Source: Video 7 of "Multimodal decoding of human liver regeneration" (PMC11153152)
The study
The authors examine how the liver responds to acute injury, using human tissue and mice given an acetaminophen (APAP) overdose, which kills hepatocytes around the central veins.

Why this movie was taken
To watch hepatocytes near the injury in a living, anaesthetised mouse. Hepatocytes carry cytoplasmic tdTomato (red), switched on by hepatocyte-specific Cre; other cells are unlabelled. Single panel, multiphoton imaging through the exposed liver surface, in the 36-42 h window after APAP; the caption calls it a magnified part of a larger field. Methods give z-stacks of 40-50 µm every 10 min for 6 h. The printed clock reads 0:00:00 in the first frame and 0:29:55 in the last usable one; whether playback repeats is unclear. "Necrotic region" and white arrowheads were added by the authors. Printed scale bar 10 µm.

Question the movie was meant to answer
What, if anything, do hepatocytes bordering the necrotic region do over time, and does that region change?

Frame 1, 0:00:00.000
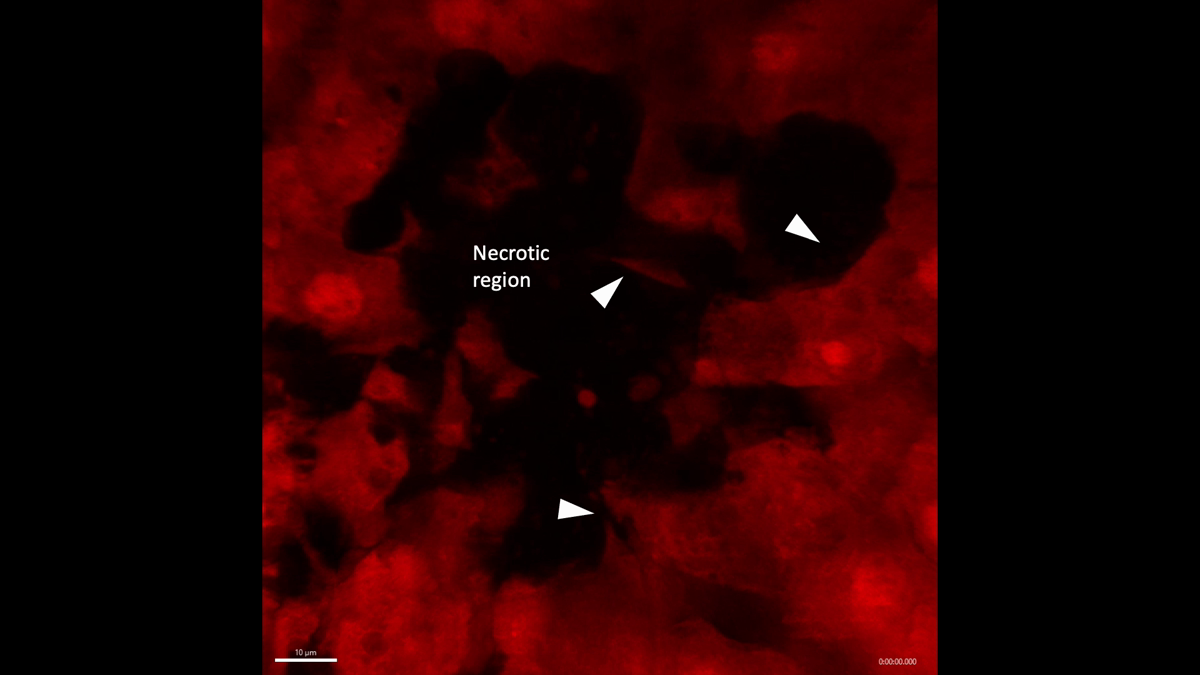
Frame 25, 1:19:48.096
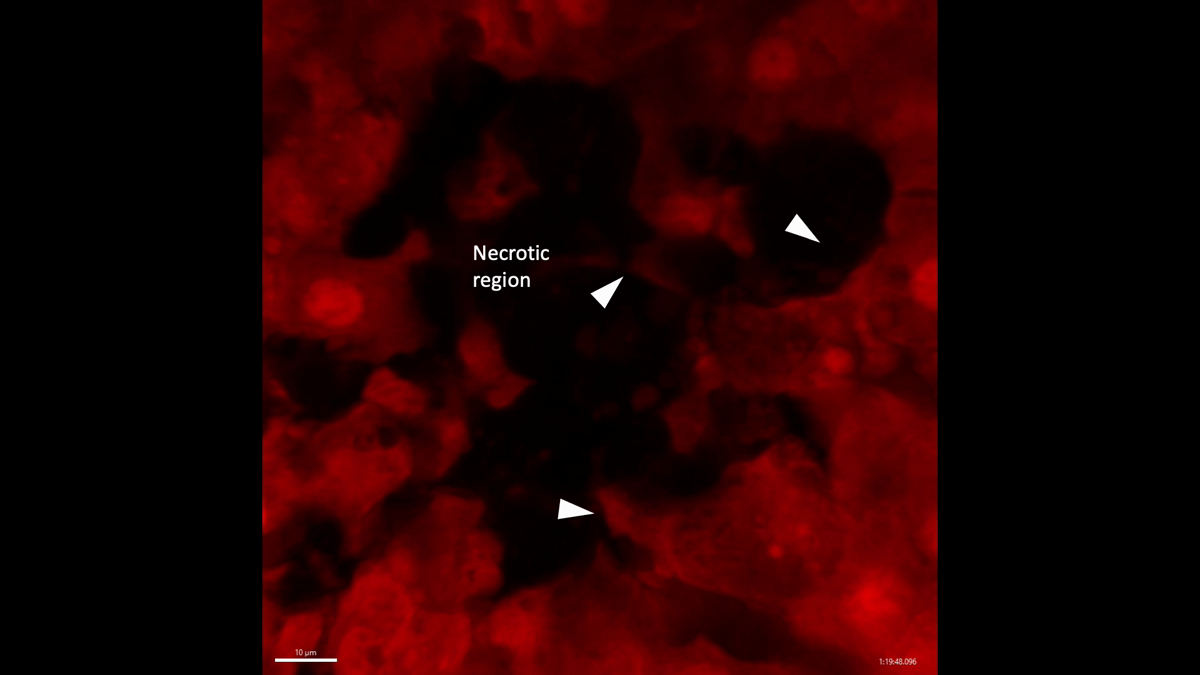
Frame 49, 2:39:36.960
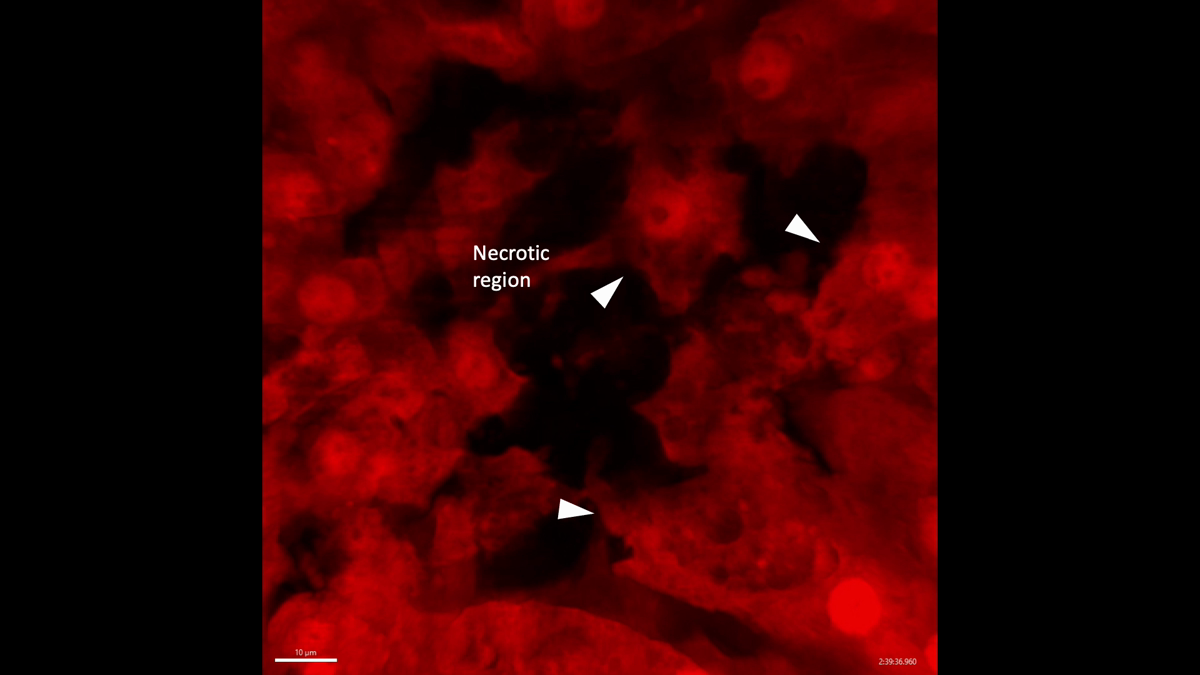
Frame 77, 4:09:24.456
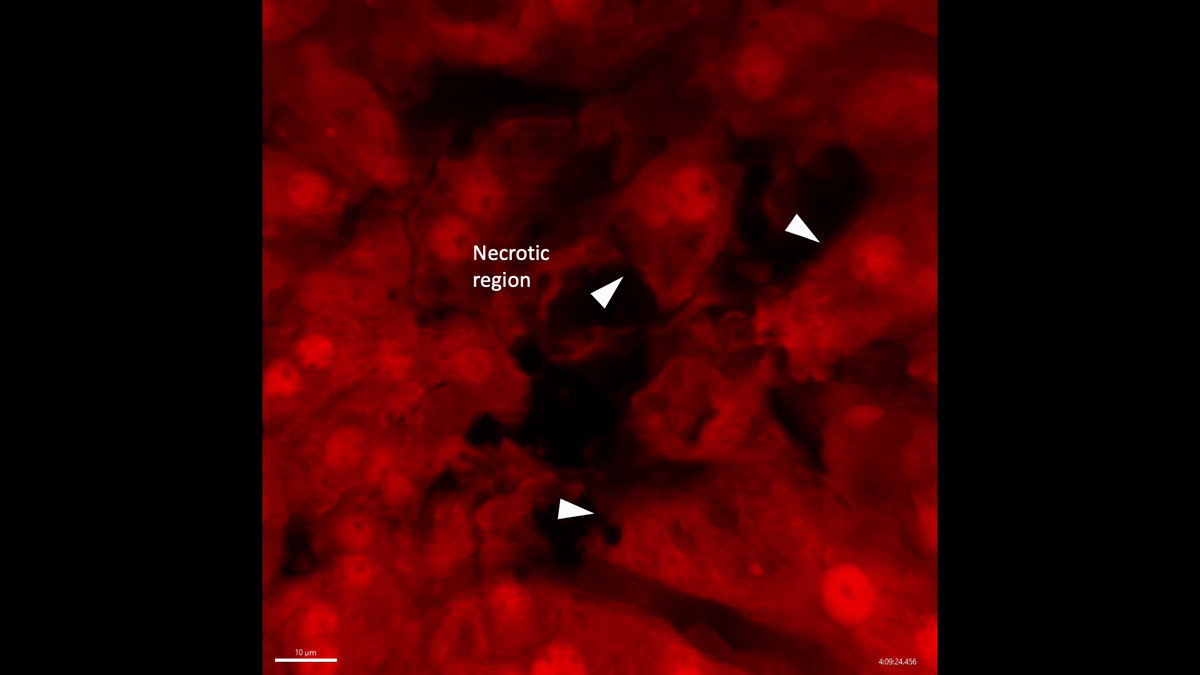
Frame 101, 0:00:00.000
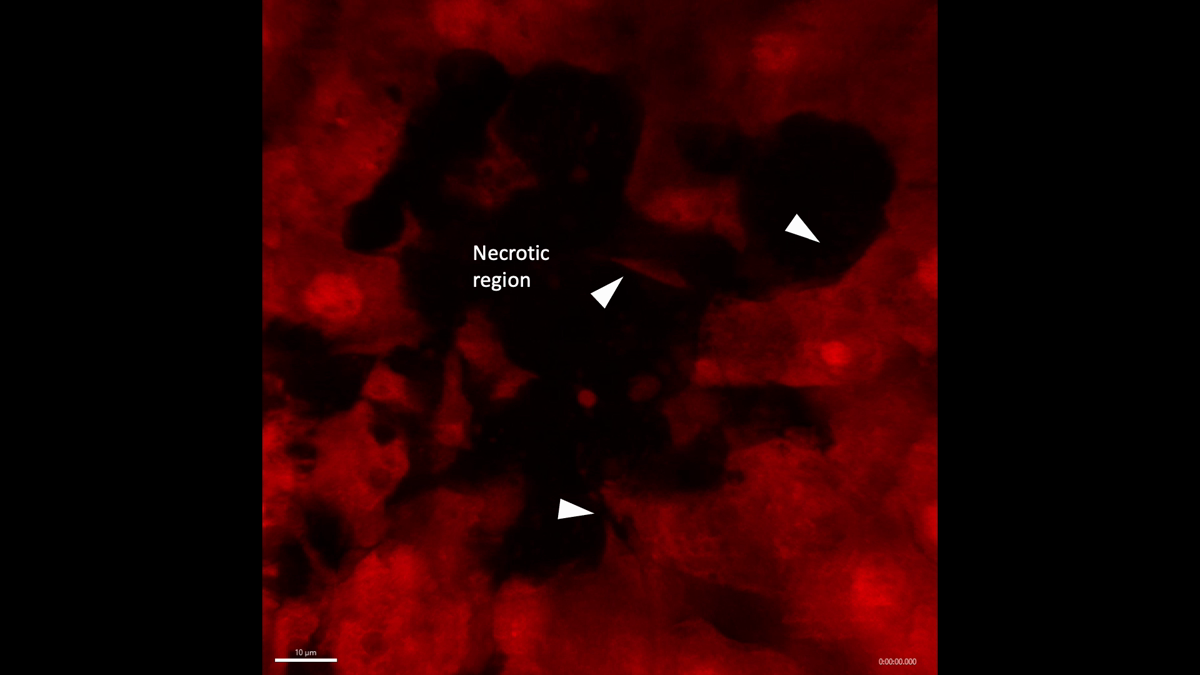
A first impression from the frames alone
A border hepatocyte pushes a lobed front into the cleft while its own nucleus stays in view. Seen: the notes measure the tip at about 17 to 21 µm from the cell's own nucleus between 2:40 and 3:10. The front changes from rounded to pointed to broad and lobed, then holds. The visible nucleus makes a simple change of plane less likely than at other margins. Inference: one burst of protrusion, probably actin-driven, followed by a pause. That would mean border hepatocytes move in short episodes and as individuals, not as a steady sheet.

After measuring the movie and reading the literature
Liver cell edges forward beside a wound
In a living mouse, one liver cell at the rim of a drug-killed patch pushed a ruffled front roughly 10 µm forward over about two hours and then slowed; a private burst followed by a true pause was not shown.

What cannot be tested comes first: without the z-stacks, spreading within the plane and motion through it cannot be fully separated, and one cell in one sequence was followed.

Thirty-six to forty-two hours after acetaminophen, surviving hepatocytes line a patch of dead tissue. The first reader picked the cell at the upper arrowhead and proposed one protrusive burst, then a rest. The file repeats 33 ten-minute time points and is the boxed part of Video 6.

The shapes hold. The edge is smooth at 1:40, carries ring-shaped ruffles from 2:00, is pointed at 2:59, and is broad and lobed by 3:20. The distances hold too: the tip lies about 16-21 um from its own nucleus between 2:40 and 3:10.

The timing holds only in part. The front was 10-12 um out at 1:40, so much of the gain came before the proposed burst, partly while the nucleus was still entering the plane. Over the full record a burst at 2:40-3:10 fits worse than a straight line in 3 of 3 tip measures. Against this, using only data after 2:09 the models are nearly tied, and one smooth fit is steepest at about 2:53. After 3:09 the front slows from 4.0-5.5 to 1.6-2.8 um/h, but still advances by more than its error. 'Slows' is fair; 'pauses' is not.

From 2:09 the nucleus keeps a section of about 8 um, and distant tissue shows no jump in the proposed window, so the later advance is probably real. Slow change of plane over the whole movie is also real.

Independence is not shown. This cell's increments rise when dark area shrinks in the part of the lesion away from it (r = -0.59), which could be shared movement or shared plane wobble. Lesion sectors do differ in their time courses, with 4 of 8 better fitted by ramps at different times, but 0 of 8 show the proposed burst. In 0 of 2 other close-ups is there a burst and pause; in Video 10 the measured distances stay mostly at 8-11 um.

The paper already reports ruffling, lamellipodia and collective migration from these videos, and its reviewers raised leader cells and passive pushing. Coordinated lamellipodial migration of epithelial cells in living tissue is also known in flies. What remains is one rough time course. Actin drive, crawling versus pushing, and the fate of the shrinking granular neighbour are untested.

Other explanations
1. Cell or tissue rising or tilting through the displayed plane: about 25% as main cause, very likely a contributor before 2:09. For: nucleus still entering the plane at 1:30-1:50; many new nuclei and borders appear; first-to-last far-field correlation in Video 6 only 0.59; the 1:59 step shrinks the whole lesion and the right-hand pocket at once. Against: steady nuclear section later; three reference nuclei remain in section, though one (lower right) grew from about 6-7 to 8 um. Needs z-stacks; cannot be run.
2. Single individual burst then true pause: about 8%. For: steepest point of the sigmoid falls at about 2:53; growth slows about two- to threefold after 3:09 in 2 of 3 measures; sectors differ in timing. Against: worse than a line in 3 of 3 tip measures over the full window; residual advance after 3:09 is 3 to 5 standard errors above zero; the +6.4 um step at 2:39 follows a -4.5 um step at 2:19; increments shared with distant margins.
3. Passive filling as the granular neighbour shrinks: overlaps with the best explanation, about 25% as contributor. For: it shrinks to a ring as the front arrives. Not separable with one label.
4. Loop seam or lateral drift: excluded as cause (33 fixed time points; most quadrant shifts below 4 px).

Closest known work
PMC11153152 (source, opened): same movie; reports ruffling, lamellipodia and collective migration of wound-edge hepatocytes. Left as new: only a rough front-versus-time curve for one cell. PMC3314956 (opened, passages): Drosophila larval epithelial cells migrate in coordination with highly dynamic lamellipodia-like protrusions in living tissue; same kind of behaviour, different animal and tissue. PMC10378165 (opened, passages): asks whether hepatocytes migrate into necrotic liver lesions; no hepatocyte protrusion imaging in the passages read. PMC9658457 (leader cells in lens wound; abstract only, not opened).

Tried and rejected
Earlier claim that the front holds only after about 4:10: dropped, because nucleus-relative segmentation already slows at 3:09. Rays alone (noisy at ruffle rings); segmentation at 3:59 and after 4:30 (leaks into neighbour, excluded). Middle-arrowhead cell as alternative target: on the cleanest column its edge creeps only about 3 um, but other columns were too noisy to measure. Increment correlation: it cannot tell shared biology from shared plane jitter. Sector test: sector dark area is a proxy for margins, not single cells, and some sectors are affected by brightness changes. Model windows and free ramps were chosen after seeing the data.

